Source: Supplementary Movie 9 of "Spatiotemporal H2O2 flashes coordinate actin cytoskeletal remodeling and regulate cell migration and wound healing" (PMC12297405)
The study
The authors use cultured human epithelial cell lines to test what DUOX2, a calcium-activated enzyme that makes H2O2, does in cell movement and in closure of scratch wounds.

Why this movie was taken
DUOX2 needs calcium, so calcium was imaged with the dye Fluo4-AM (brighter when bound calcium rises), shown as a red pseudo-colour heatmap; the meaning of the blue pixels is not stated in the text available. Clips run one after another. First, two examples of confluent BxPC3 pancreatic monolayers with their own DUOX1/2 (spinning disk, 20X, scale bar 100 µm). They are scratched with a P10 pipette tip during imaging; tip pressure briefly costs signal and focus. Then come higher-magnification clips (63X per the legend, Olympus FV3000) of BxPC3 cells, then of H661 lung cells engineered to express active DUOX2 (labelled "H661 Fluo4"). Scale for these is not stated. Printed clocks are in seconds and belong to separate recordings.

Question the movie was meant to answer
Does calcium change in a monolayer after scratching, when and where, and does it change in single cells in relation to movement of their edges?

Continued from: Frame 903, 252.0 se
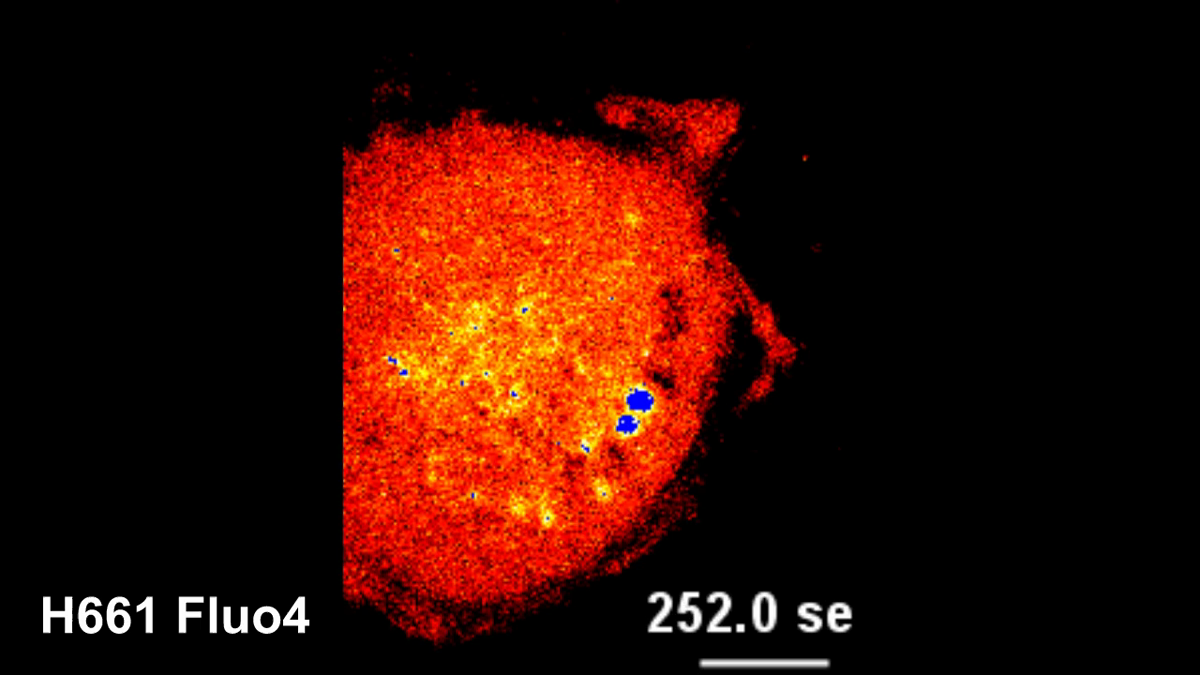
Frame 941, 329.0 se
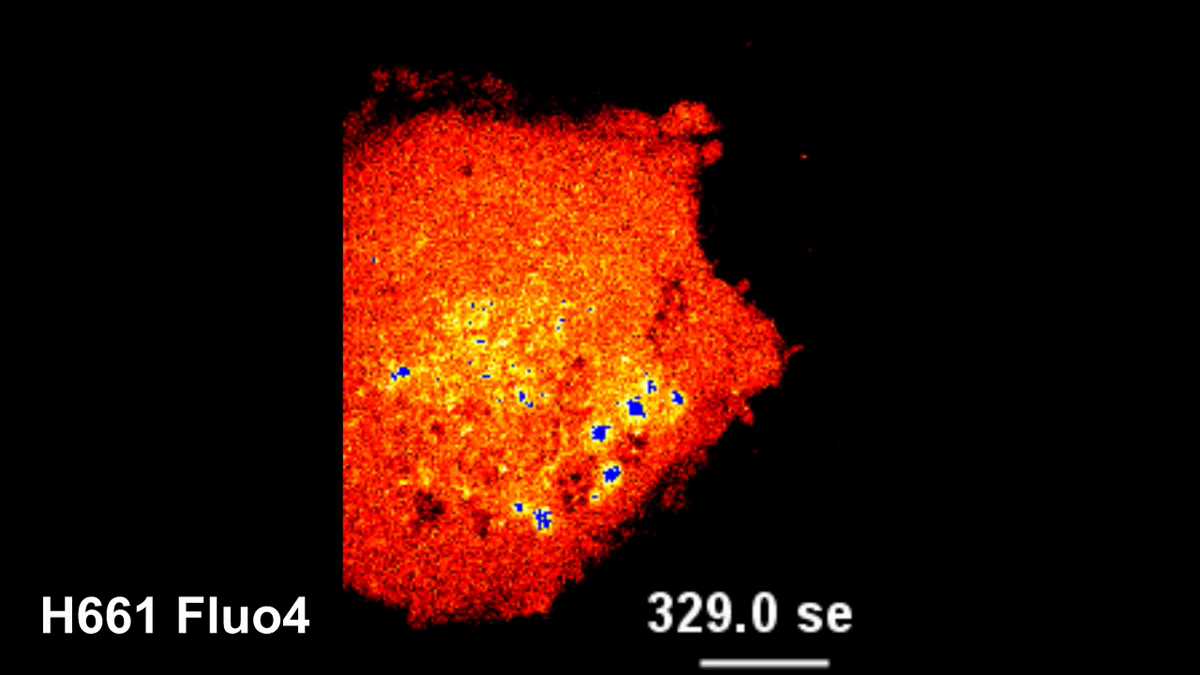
The cell turns its flickering edge into cytoplasm-filled spread area, and no sharp calcium flare precedes it. At 280 to 287 sec the body margin bulges toward the shrinking tongue, the tongue is gone by 294, and by 301 a new lamella lies along the flank behind a dark gap. By 315 Fluo4 fills that gap and the base of the older tongue together, and the rounded outline becomes two corners joined by a concave edge. This fits cytoplasm flowing in behind actin-driven protrusion, with tension between adhesions, though a focus shift could exaggerate the simultaneous filling.

The wedge stays dimmer than the body, so no calcium hotspot is evident at its front. Away from the puncta, Fluo4 in the cytoplasm behind the wedge stays nearly level from 273 to 329 sec, so a local rise does not announce the extension. The body as a whole is only about 5 percent brighter by 329, a drift that thickness or focus could produce. Steady calcium could still support DUOX2, but this spreading needs no visible new calcium pulse. The paired puncta shrink and enlarge again by 315; moving vesicles or focus changes fit this best.

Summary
Resting epithelial cells keep cytosolic calcium low, so injury can raise it within seconds, a signal that could activate DUOX2. In the first BxPC3 sheet, the cut near 15 sec raised Fluo4 at the margin; the front reached about 300 µm by 17 sec, 770 µm by 30 sec and about 1 mm, faintly, by 47 sec, and the signal was fading by 75 to 103 sec. In the second, the cut at 93 to 94 sec launched a wave that reached about 550 µm by 99 sec and cells 770 to 900 µm away by 100 to 131 sec; most rows still held about half or more of their rise at 159 sec. Spread ATP, store release and then pumping probably explain this, with membrane tears adding calcium entry at the edge. Neither margin advanced. In the BxPC3 cluster, one cell flared from the start, peaked near 44 sec and withdrew its lamellae by 76 sec; a small neighbour and, modestly, the outermost cell rose later, and both then contracted. The H661 cell cycled protrusions and spread into a wedge by 315 sec, with one small Fluo4 step at 189 to 210 sec.

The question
The movie answers this partly. For sheets, it answers clearly that calcium rises after scratching: first beside the cut, then inward, decaying unevenly over tens of seconds (first sheet, 14 to 103 sec; second, 93 to 159 sec, against its quiet state at 50 to 89 sec). Both sheets agree, and jolts or pressure before cutting gave no visible lasting rise. For single cells, the evidence is weaker. The BxPC3 flare begins before most of the edge withdrawal (16 to 76 sec), and smaller, later rises precede slower contraction of two neighbours; in H661 the small step at 189 to 210 sec coincides with one retraction, but extension has no matching flare, and thickness or focus may contribute. Causality, DUOX2 activity, H2O2 and actual closure are not shown.

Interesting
First, the wave outran free diffusion in both sheets. The first front slowed roughly as distance grows with the square root of time; the second sped up from about 70 to 150 µm per second (94 to 99 sec), then slowed. Flow may carry ATP from damaged cells. I am moderately sure, although the printed bar may overstate distances; apyrase, P2Y blockers and laser wounding without tip-driven flow would test it.

Second, the BxPC3 flare was followed 10 to 25 seconds later by weaker rises in two neighbours, and all three cells contracted. A shared messenger may coordinate withdrawal, with RhoA and ROCK sustaining slower contraction. My confidence is low, from one cluster; gap-junction block, apyrase, calcium uncaging, BAPTA and ROCK inhibition would help.

Third, H661 protrusions regrew at the same places, one along a persistent fibre (0 to 329 sec). Lasting adhesions may act as edge memory. I am fairly sure of the regrowth, less of the cause; imaging paxillin and cutting the fibre by laser, with and without DUOX2 activity, would test it.

